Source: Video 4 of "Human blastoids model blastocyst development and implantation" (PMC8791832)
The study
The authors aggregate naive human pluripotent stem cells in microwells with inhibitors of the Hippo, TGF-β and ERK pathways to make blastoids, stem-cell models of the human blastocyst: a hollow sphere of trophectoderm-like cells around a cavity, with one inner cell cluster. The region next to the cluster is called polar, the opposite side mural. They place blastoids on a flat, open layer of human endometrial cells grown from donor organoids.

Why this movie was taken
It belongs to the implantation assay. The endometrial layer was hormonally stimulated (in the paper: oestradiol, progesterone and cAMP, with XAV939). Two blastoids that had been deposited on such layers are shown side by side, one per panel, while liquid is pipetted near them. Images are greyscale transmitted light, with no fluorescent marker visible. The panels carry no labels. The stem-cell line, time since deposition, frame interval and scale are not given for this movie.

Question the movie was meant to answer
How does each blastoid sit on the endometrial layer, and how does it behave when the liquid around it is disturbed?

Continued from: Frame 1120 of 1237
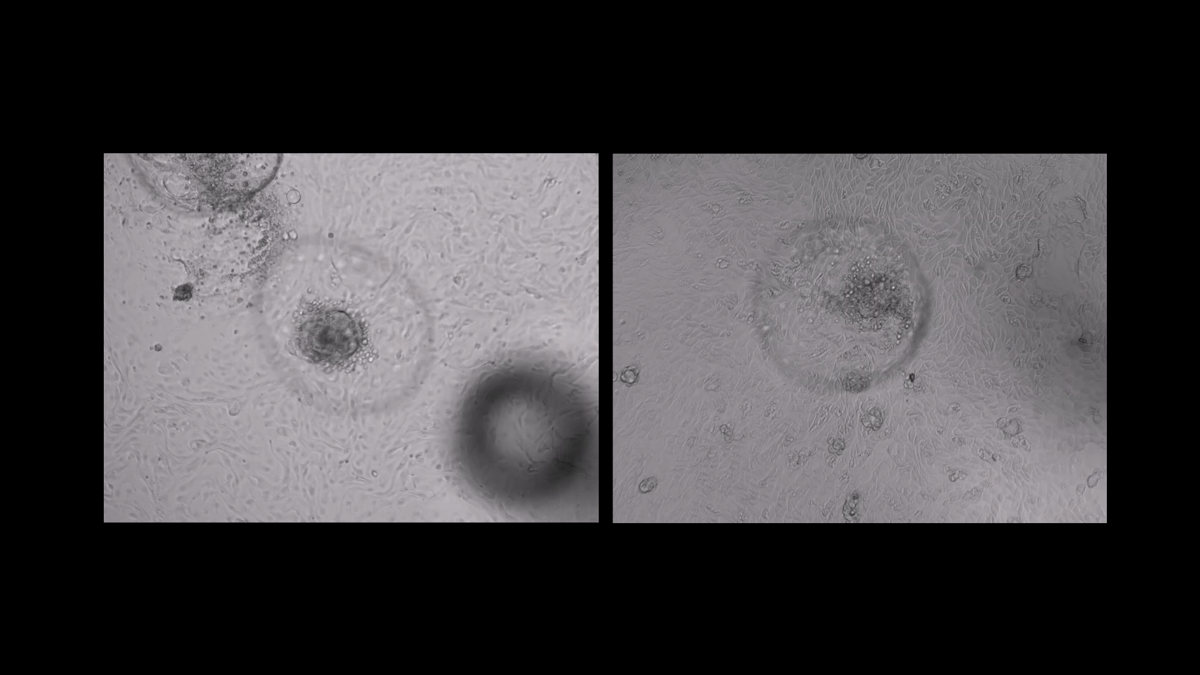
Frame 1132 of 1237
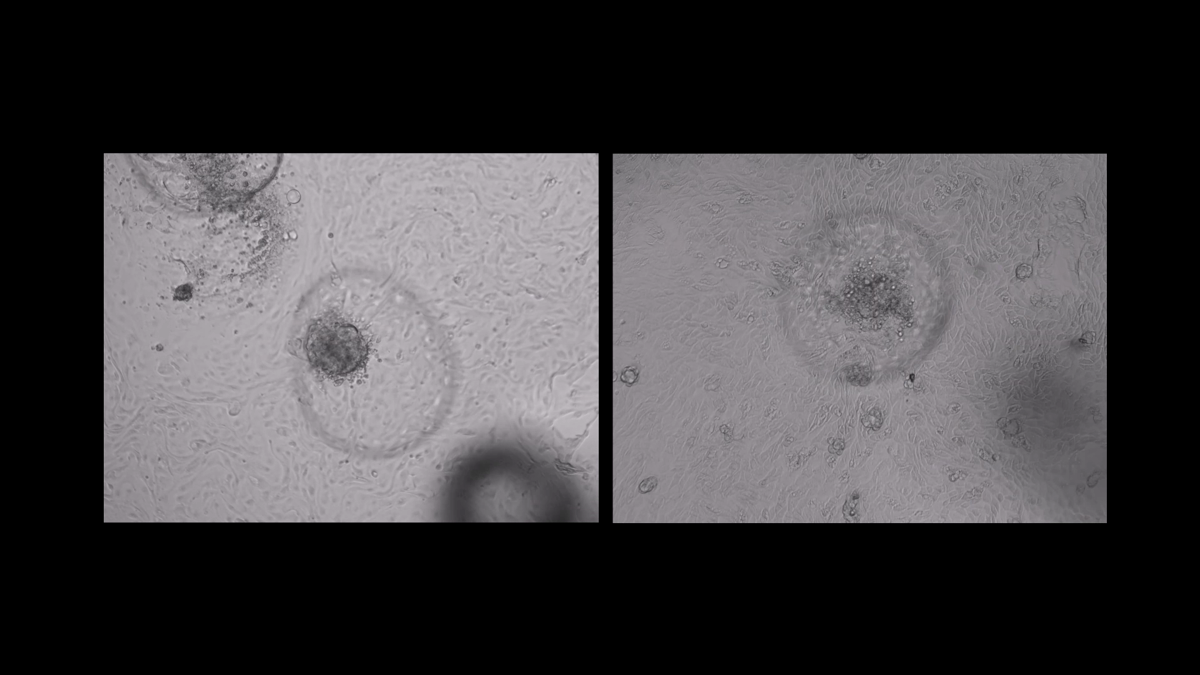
The left blastoid's polar side holds again as the cavity is drawn past it toward the pipette. The cavity moves by nearly a third of its width, mostly early in the interval, then slows almost to a stop while the pipette moves a little farther round. The cluster follows by about a quarter over nearly the same endometrial cells and ends against the trailing wall, where a few cells show at the vesicle's edge. Leaning well beyond the cluster fits suction better than recoil alone. The slowing suggests that drag becomes balanced by a compliant polar contact or by weight, or that the flow fades.

The right blastoid stands up again. Its body shifts back until it is nearly centred over a cluster that barely moves, and the sharper wall beside the cluster blurs as it probably lifts out of focus. This repeats recovery over one low spot, still without separating adhesion from weight or suction.

Both epithelia stay inflated, and the endometrial gap, uncovered as the pipette moves off, shows no visible further peeling.

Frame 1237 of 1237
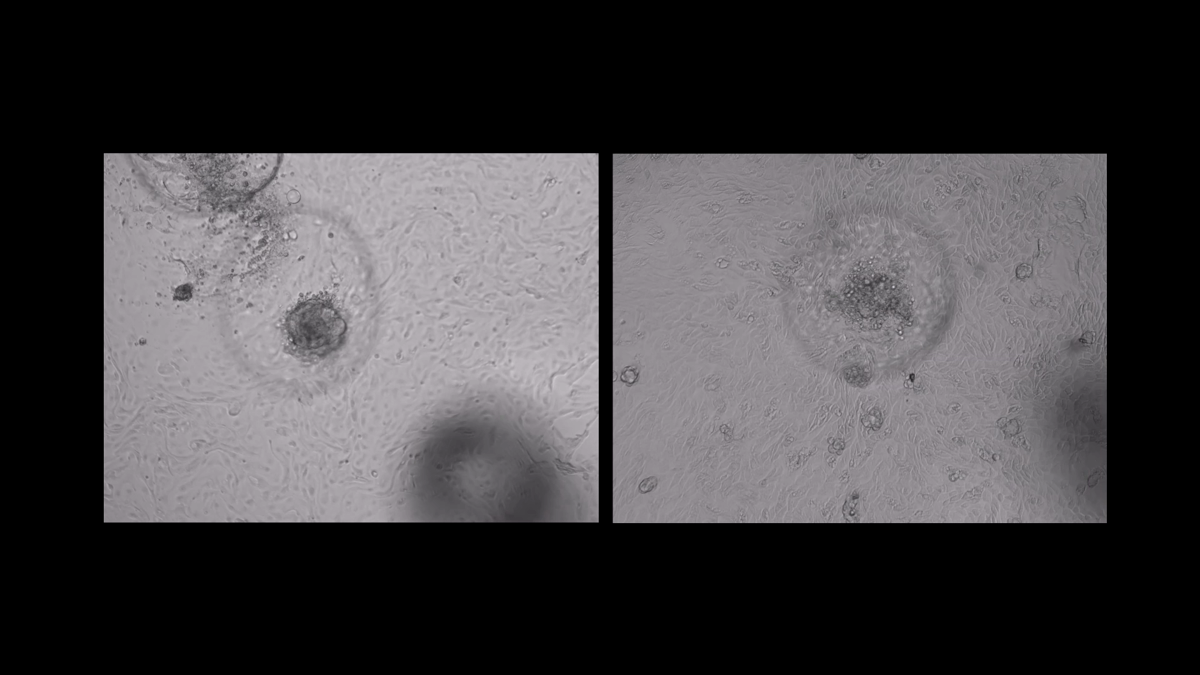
The left blastoid's polar side holds through two more reversals, which fits anchorage with little springiness. Its cavity swings away from the pipette by over half its width, creeps back slightly with the pipette out of view, crosses its cluster toward the returning pipette, then is thrown away again. It stays displaced while the pipette moves, returning only slightly. Suction and expulsion therefore explain the swings better than recoil, and the polar contact probably acts mainly as a flexible pivot. The cluster follows by about a third, over nearly the same endometrial cells. The loose particle, by contrast, has been carried away over the movie by more than a quarter of the vesicle's width.

The right blastoid makes three large leans along different axes, two baring the rim clump and one passing over it, and rights itself each time. Its cluster does not measurably move and keeps its cell pattern against the sheet, so attachment of its low side is likely; weight or return flow may help to right it.

Both epithelia remain inflated, and the visible endometrial gap does not widen. The movie thus supports cluster-side attachment in both blastoids, without revealing its molecules or showing invasion.

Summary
Each blastoid's trophectoderm-like epithelium encloses a fluid-filled cavity, with an inner cluster that lies low, next to the endometrial cells. Liquid drag tilts the cavity while the cluster-bearing side acts as a pivot. No frame interval is given, so times are frame numbers. Between frames 19 and 22 the left endometrial sheet changes from intact to locally open without visible tearing, probably across a break in the recording; its edge and strands then held to the end. The left cavity snapped away from the pipette more than twenty times, by up to about 60% of its width, and returned more slowly, with its cluster following by a quarter to a third. A loose particle moved with these swings, tying them to flow, and was carried off by more than a quarter of the vesicle's width, whereas the cluster kept the same relation to the vesicle and sheet throughout. The right blastoid's early sideways look was a tilt: it slowly stood up by about frame 75, then leaned along several axes, strongly at 958 and 1120, while its cluster stayed put. At 1237 both clusters remained over nearly the same endometrial cells, and both vesicles were still inflated.

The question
The movie answers this largely. It shows clearly that both blastoids rest cluster-side down and rock without being carried away. Both are probably anchored through their polar trophectoderm. The left cluster returns to the same base after swings in opposite directions (frames 532, 784, 916 and 1237), while a free particle drifts off. The right cluster does not measurably move while its body shifts over a range of about 40% of its width (898, 1021 and 1117), and its cells stay sharp and in register with the sheet; rolling on the underside should have tilted them. Weight or return flow could still help to right it. The direct cell contact is hidden beneath each vesicle. Neither a mural-side-down blastoid nor an unstimulated layer is shown, so the movie cannot establish that attachment needs polar trophectoderm or endometrial receptivity. It shows no invasion.

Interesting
1. The left cluster follows its cavity by a quarter to a third, the right one not measurably. A compact ball of inner cells standing on a fixed pivot, its centre about a third of a radius up, would follow by about that much, so the left contact need not stretch. The right cluster is looser, so it may lie flatter, over a broader contact. The difference is clear, its cause uncertain. Side-view imaging under calibrated flow, with E-cadherin and integrin staining, could separate these.

2. The left cavity often stays displaced instead of springing back (frame 1237), so the polar contact may be a flexible, weakly elastic hinge, as a small early adhesion might be. Confidence is moderate, because residual flow could hold it there, and the loose particle creeps back during the slow returns. Tracking beads would show when flow stops; repeating the test hours later would show whether the contact stiffens.

3. The neighbouring structure beside the left blastoid has a curved wall and scattered granular cells, and does not measurably move from frame 22 on, under flow that swings the blastoid beside it. It could be another blastoid, more firmly attached and spreading, or a damaged one shedding cells. Its stillness is clear, its identity a guess. Staining for GATA3, OCT4, hCG and cell death would help.

